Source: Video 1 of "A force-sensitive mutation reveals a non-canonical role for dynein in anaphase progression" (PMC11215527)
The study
The authors make missense mutations in the Drosophila Dynein heavy chain gene, the motor subunit of cytoplasmic dynein, and examine their effects in flies and on purified motors. One of them, S3372C, changes a single serine to cysteine in the microtubule-binding domain.

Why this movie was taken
It is part of the description of mitosis in living early (preblastoderm cycle) embryos from control and S3372C mothers. Two example movies are shown side by side; by the caption order the left panel is control and the right is S3372C (the panels themselves do not carry genotype labels). Jupiter-GFP (green, printed as Jup-GFP) labels microtubules; His2Av-mRFP (magenta, printed as His H2A-RFP) labels chromatin. Spinning disk confocal, single focal plane, 0.2 frames/s (one frame about every 5 s); printed clock in min:s, 00:00 to 04:33. Scale bar 10 µm.

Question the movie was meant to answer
How do the microtubules and chromatin behave over time in control and S3372C embryos, and do they differ?

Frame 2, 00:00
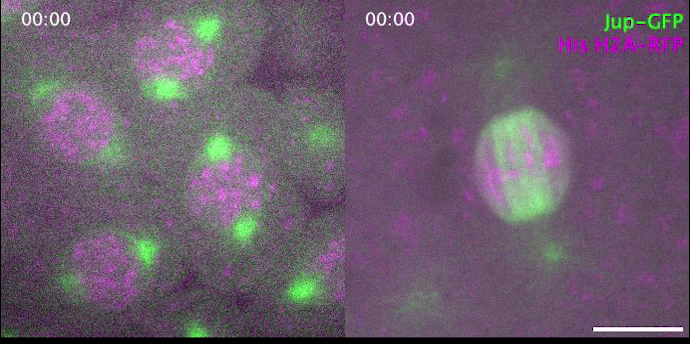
An early Drosophila embryo is a syncytium: its nuclei divide rapidly in shared cytoplasm, running on proteins the mother loaded into the egg, so the mother's genotype decides which dynein does the work. Normally, paired centrosomes nucleate microtubules from opposite sides of each nucleus. Once the envelope opens at the poles, those microtubules invade and capture chromosomes. Dynein, walking toward minus ends, helps hold centrosomes to the nucleus and spindle, focus the poles, and carry checkpoint proteins off attached kinetochores so that anaphase can begin. S3372C alters the domain that grips the microtubule, so the movie asks which of these jobs suffers.

The control nuclei are in prophase. Jupiter marks compact asters on opposite sides of several nuclei and is only weakly raised inside them, with no spindle fibres there, while histone is gathering into clumps as chromatin condenses.

The mutant embryo is already in mitosis, so the shared clock does not align the two cell-cycle stages. Its one visible spindle has thick microtubule bundles with broad, blunt poles, and chromatin lies scattered among them rather than in a tight plate. Faint Jupiter foci sit about 4 and 5 µm beyond its two poles. They are probably centrosomes that have come away from the spindle, although a single focal plane could hide connections. One frame cannot tell whether this spindle is still aligning its chromosomes or is stalled.

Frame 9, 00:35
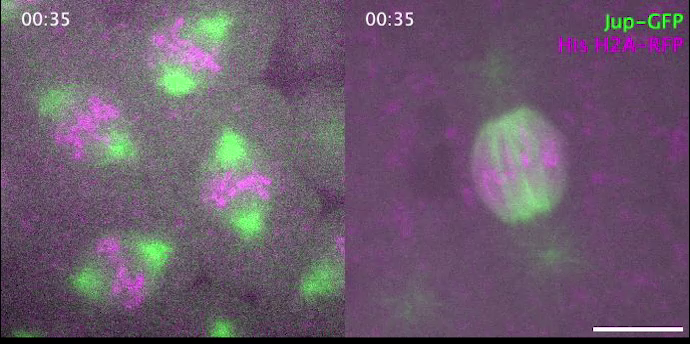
The control nuclei have passed from prophase into prometaphase within about half a minute. From roughly 00:10, their rounded chromatin clouds draw in and the compact asters broaden into cones pointing at the chromosomes. This fits nuclear envelope breakdown at the poles, with centrosomal microtubules growing in and capturing kinetochores, although neither membrane nor kinetochores are labelled. The chromosomes of the central nucleus already form a ragged band between its poles by 00:25, while neighbours are slightly behind. The centrosomal Jupiter signal stays at the tips of the forming spindles, so poles and centrosomes remain together.

The mutant spindle barely changes: its length, blunt poles and scattered chromatin persist, with no chromatid separation. The faint asters beyond its poles also stay apart, making a lasting detachment more likely than a passing fluctuation. Another weak aster lies farther off without visible chromatin, possibly a free centrosome. Thirty-five seconds of little progress is compatible with arrest but too short to establish it.

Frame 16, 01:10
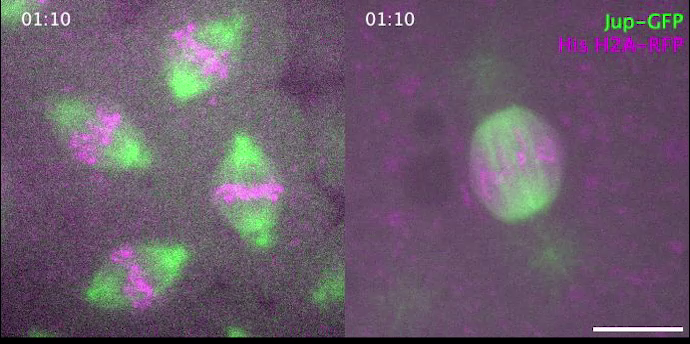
The control chromosomes are congressing, and the central nucleus has reached metaphase. Its ragged band straightens by about 00:45, tightens into a thin plate by 00:55 to 01:00, and then holds. Meanwhile, Jupiter-labelled microtubules fill the gap between poles and chromosomes, turning two separate cones into one tapered spindle. Balanced pulling by kinetochore fibres from opposite poles, with chromokinesins pushing on the arms, probably centres the chromosomes. The neighbouring spindles also fill in, but their chromatin remains clumpy, so they either lag slightly or lie tilted in the focal plane. No control chromatids have separated yet.

The mutant spindle makes no comparable progress: its chromatin stays spread among the bundles, and its poles stay broad. Its asters remain detached beyond both ends, so the blunt poles persist without visible centrosomes. The bundles look slightly less distinct by 01:10 and the clearest aster has dimmed by roughly a fifth since 00:35; dimming in both places fits a slow focus shift better than microtubule loss. Over seventy seconds without alignment or anaphase, while a control nucleus went from prophase to metaphase, strengthens the case for a stall.

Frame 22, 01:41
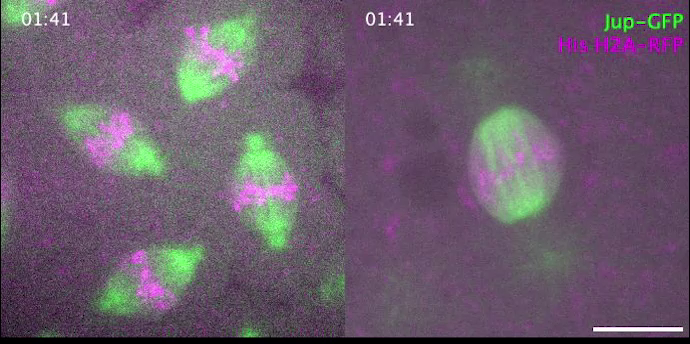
The control spindles are in late prometaphase to metaphase, where opposing pulls keep chromosomes near the equator while sister chromatids stay joined. The central plate stays compact until about 01:31, then becomes looser and more uneven, with Jupiter-labelled fibres visible across it by 01:36 to 01:41. Chromosome movement, spindle tilt or the very start of separation could explain this, but no two chromatid sets have parted. Its centrosomes now stand out as small knobs joined to the tapered poles, a useful contrast with the mutant. The neighbouring chromosomes remain in uneven bands.

The mutant spindle keeps its length and broad poles, and its centrosome-like asters remain separate. They go on fading: the clearest has little more than half its starting contrast, and the chromatin-free aster farther off is now barely above background. The bundles sharpen only slightly, so the focal plane is probably still drifting away from the asters. Chromatin lies in a loose oblique zone across the middle, suggesting that chromosomes can be held near the equator but not gathered into a tight plate. With no anaphase after 101 seconds, the stall looks more likely. Unsatisfied attachments or failed checkpoint-protein removal could each cause it, and these markers cannot distinguish them.

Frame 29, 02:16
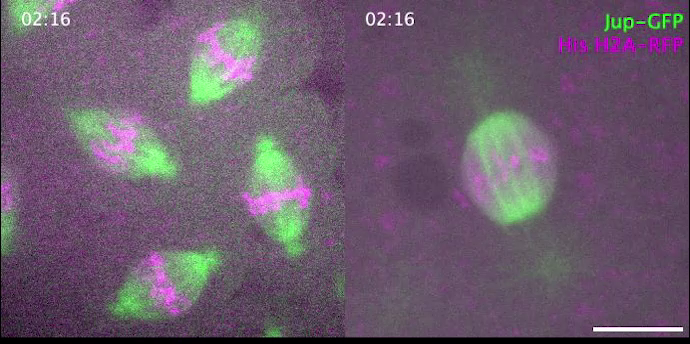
The control spindles are holding metaphase, a balance of forces in which microtubules keep turning over while spindle length and shape stay nearly constant. The clearest plate is compact again by 02:06 and still undivided at 02:16, so its looser look at 01:41 was not the start of anaphase. The neighbouring chromosomes remain in uneven bands near their equators. Small Jupiter-rich knobs stay joined to the tapered poles, so centrosome attachment persists under spindle tension. These nuclei are probably waiting for the last attachments to be made, or for APC/C activity to build up enough to release cohesin, but neither is reported here.

The mutant spindle also holds its length, but one centrosome-like aster is moving away from it: the gap to its pole, 3.6 µm at the start and 4.7 µm at 01:41, is now about 5.4 µm. That pole is therefore not holding the aster at a fixed distance. At the other end, faint Jupiter signal reaches from the aster toward the pole, perhaps a weak microtubule link. The bundles run nearly parallel between broad poles, with chromatin in separate clumps among them. A strand that pointed toward one pole is no longer seen, whether drawn in or out of plane. At 136 seconds there is still no anaphase, consistent with arrest.

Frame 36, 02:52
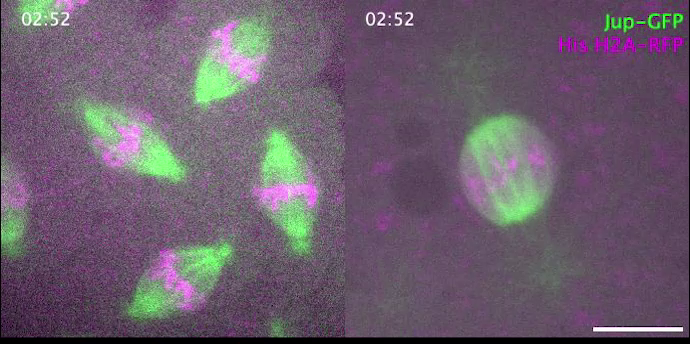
The control spindles are still holding metaphase, with sister chromatids together and the forces on them balanced. The clearest plate stays narrow and undivided throughout, and its spindle keeps its length and focused poles. The neighbouring chromosomes stay in uneven bands, and the spindles shift together, so this is bulk movement of the cytoplasm or embryo rather than spindle elongation. The anaphase trigger has evidently not taken effect.

The mutant spindle also nearly holds its shape. Its chromatin clumps keep roughly the same places among the parallel bundles, so they are probably held by microtubules but not drawn into one plate. Its detached asters, now faint and diffuse, continue to separate: they lie about 26 µm apart, against 22 µm at the start, and the gaps to the poles are roughly 7 and 6 µm. Because the spindle does not lengthen, the asters are moving independently of pole separation, perhaps by cytoplasmic flow or pulling on their own microtubules. The possible link to a pole does not strengthen.

One caution on the earlier arrest reading: the control has also spent over two and a half minutes since prophase without anaphase. Until it divides, disorganised chromosomes and detached asters distinguish the mutant better than lack of anaphase does.

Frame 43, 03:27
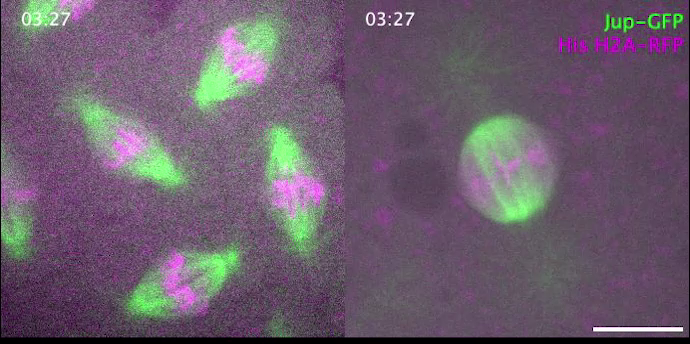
The control spindles are probably entering anaphase: sister chromatids seem to be losing cohesion and starting to move toward opposite poles. The clearest plate stays narrow until about 03:02, thickens along the spindle axis from 03:07, and by 03:22 to 03:27 opens into ragged strands with gaps between them. Unlike the brief loosening at 01:41, this widening is progressive, and the neighbouring spindle below begins to open at 03:27. Such near-synchrony is expected in shared cytoplasm, where APC/C probably triggers separase to cut cohesin. Spindle length barely changes, so this early movement probably reflects shortening kinetochore fibres rather than pole separation. Two fully parted chromatid sets are not yet visible.

The mutant spindle shows no such change: its chromatin clumps keep their places among parallel bundles, and faint asters remain detached beyond its broad poles. Because it was already in mitosis when the control was in prophase, it has now outlasted the control's time to apparent anaphase, so the arrest reading regains strength, though it rests on one spindle.

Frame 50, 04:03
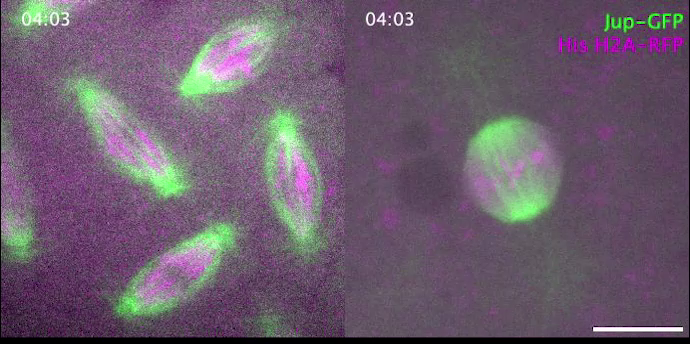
The control spindles are now in anaphase. Chromatin in all four clear spindles spreads from a plate into strands along the spindle axis, slowly until about 03:38 and then quickly from 03:48. By 04:03 the lower spindle has a gap opening at its equator. Kinetochores probably lead toward the poles with arms trailing, confirming the tentative anaphase call at 03:27. One clump at this spindle's edge lags, then joins the strands by about 03:58.

The spindles also lengthen by roughly a tenth, so pole separation probably now adds to kinetochore-fibre shortening. Jupiter thins in the half-spindles, leaving fibres along the edges and strong signal at the attached centrosomes, where astral fibres are clearer. Falling Cdk1 activity could drive this remodelling, but it is not reported here.

The mutant spindle neither lengthens nor separates its chromatin, and its faint asters stay detached. With sister separation now clear in the control, its failure to progress is a real contrast, supporting metaphase-like arrest without identifying the cause.

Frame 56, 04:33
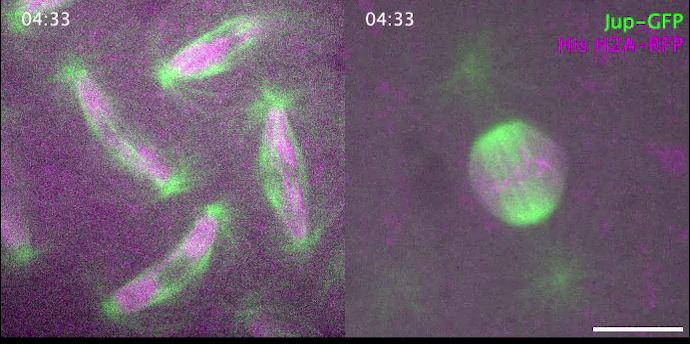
The control embryo is carrying anaphase through to chromosome segregation. In the lower spindle the equatorial gap widens until, by 04:23 to 04:33, two compact chromatin masses sit near opposite poles. In its neighbours chromatin reaches toward both poles but is still joined by strands, probably trailing arms. The clearer spindles lengthen by roughly another tenth and become slimmer, and two bow. Sliding of antiparallel midzone microtubules probably pushes the poles apart, and bowing would fit that push meeting resistance, though no forces are measured. Polar Jupiter opens into splayed astral arrays, while the centrosomes stay attached.

The mutant spindle neither elongates nor separates its chromatin, which remains a ragged zone between broad poles. From 04:08 its distant asters sharpen into radial arrays, supporting their identity as detached centrosomes that still nucleate microtubules. The visible chromatin pattern switches in the same frame, so a jump in focal plane, not new microtubule growth, best explains the sharpening; the chromatin is unsegregated in this plane too. The asters end about 6.4 µm beyond each pole, farther than they began. Across the whole movie the mutant spindle stays bipolar yet stalled in a metaphase-like state, even shortening by about 7%. Detachment and stalling occur together, but these markers cannot show that one causes the other.

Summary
Early fly embryos divide nuclei in shared cytoplasm, using maternally supplied dynein. Centrosomal microtubules capture chromosomes, opposing forces hold them at the equator, and cohesin loss then lets sisters separate.

The control embryo carried this through. Its nuclei were in prophase at 00:00, with asters on opposite sides of condensing chromatin. Spindles formed from about 00:10, and the clearest plate was tight by 00:55–01:00. Metaphase held until about 03:02. Chromatin began to open along the spindle axis from 03:07, spread quickly from 03:48, and in one spindle reached two separate masses by 04:23–04:33 as spindles lengthened and slimmed. Centrosomes stayed attached throughout.

The S3372C embryo was already in mitosis at 00:00. Its spindle stayed bipolar and shortened by about 7%, with broad poles and chromatin loosely spread among near-parallel bundles. Centrosome-like asters lay beyond both ends, at first about 4 and 5 µm from the poles and by the end about 6.4 µm. It showed neither a tight plate nor anaphase by 04:33, probably a metaphase-like arrest.

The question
The movie partly answers it. The two examples clearly differ: control chromosomes align (01:10, 02:16), begin separating (03:27) and segregate (04:33), while mutant chromatin stays unsegregated in those same frames. Mutant poles are blunt with detached asters, most convincingly at 04:33; control centrosomes remain joined to tapered poles.

The arrest reading is good but limited. The mutant outlasted the control's path from prophase to anaphase, yet its mitotic entry and eventual fate were not filmed, and here it rests on one spindle in one focal plane. Companion movies from the study support it: a centrosome-marked S3372C spindle goes 11 minutes without anaphase while its control divides, although its centrosomes lie much closer to the poles, so the wide gap seen here is not universal. In the other two companions, dynein remains on mutant kinetochores and Rod remains concentrated mid-spindle. This is compatible with failed checkpoint removal, but the present markers cannot separate that from faulty attachment or centrosome loss, or say how often the stall occurs.

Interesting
The mutant spindle keeps two poles without visibly attached centrosomes. Drosophila embryos with disrupted centrosomes can build barrel-shaped spindles from augmin-dependent microtubules (PMC3898610), and crosslinking motors may help. I am fairly confident of the observation, but not the mechanism. Z-stacks with centrosome and Asp markers, then augmin or Ncd depletion, would test it.

The asters move apart, from about 22 to 26 µm, mostly between 01:41 and 02:52, while the spindle does not lengthen; the line joining them also turns by about 8°, in the same sense as the spindle bundles. Loose tethers or shared cytoplasmic flow could keep them in line without holding them at the poles. My confidence is moderate for the movement and low for the cause. Their blurring and abrupt sharpening at 04:08 are probably focus changes. Volumetric imaging with a centrosome marker, and cutting the space between aster and pole by laser, would test for a tether.

An additional faint aster lies away from the mutant spindle, without visible chromatin, and only one spindle occupies the field. Embryos depleted of the dynein adaptor Spindly often contain a single metaphase-arrested spindle, and weaker depletion gives detached centrosomes (PMC6027351), so an early block is plausible. Free centrosomes may be accumulating, although a neighbouring nucleus could be out of plane. My confidence is low to moderate. Counting centrosomes and nuclei in whole, staged embryos would test it.

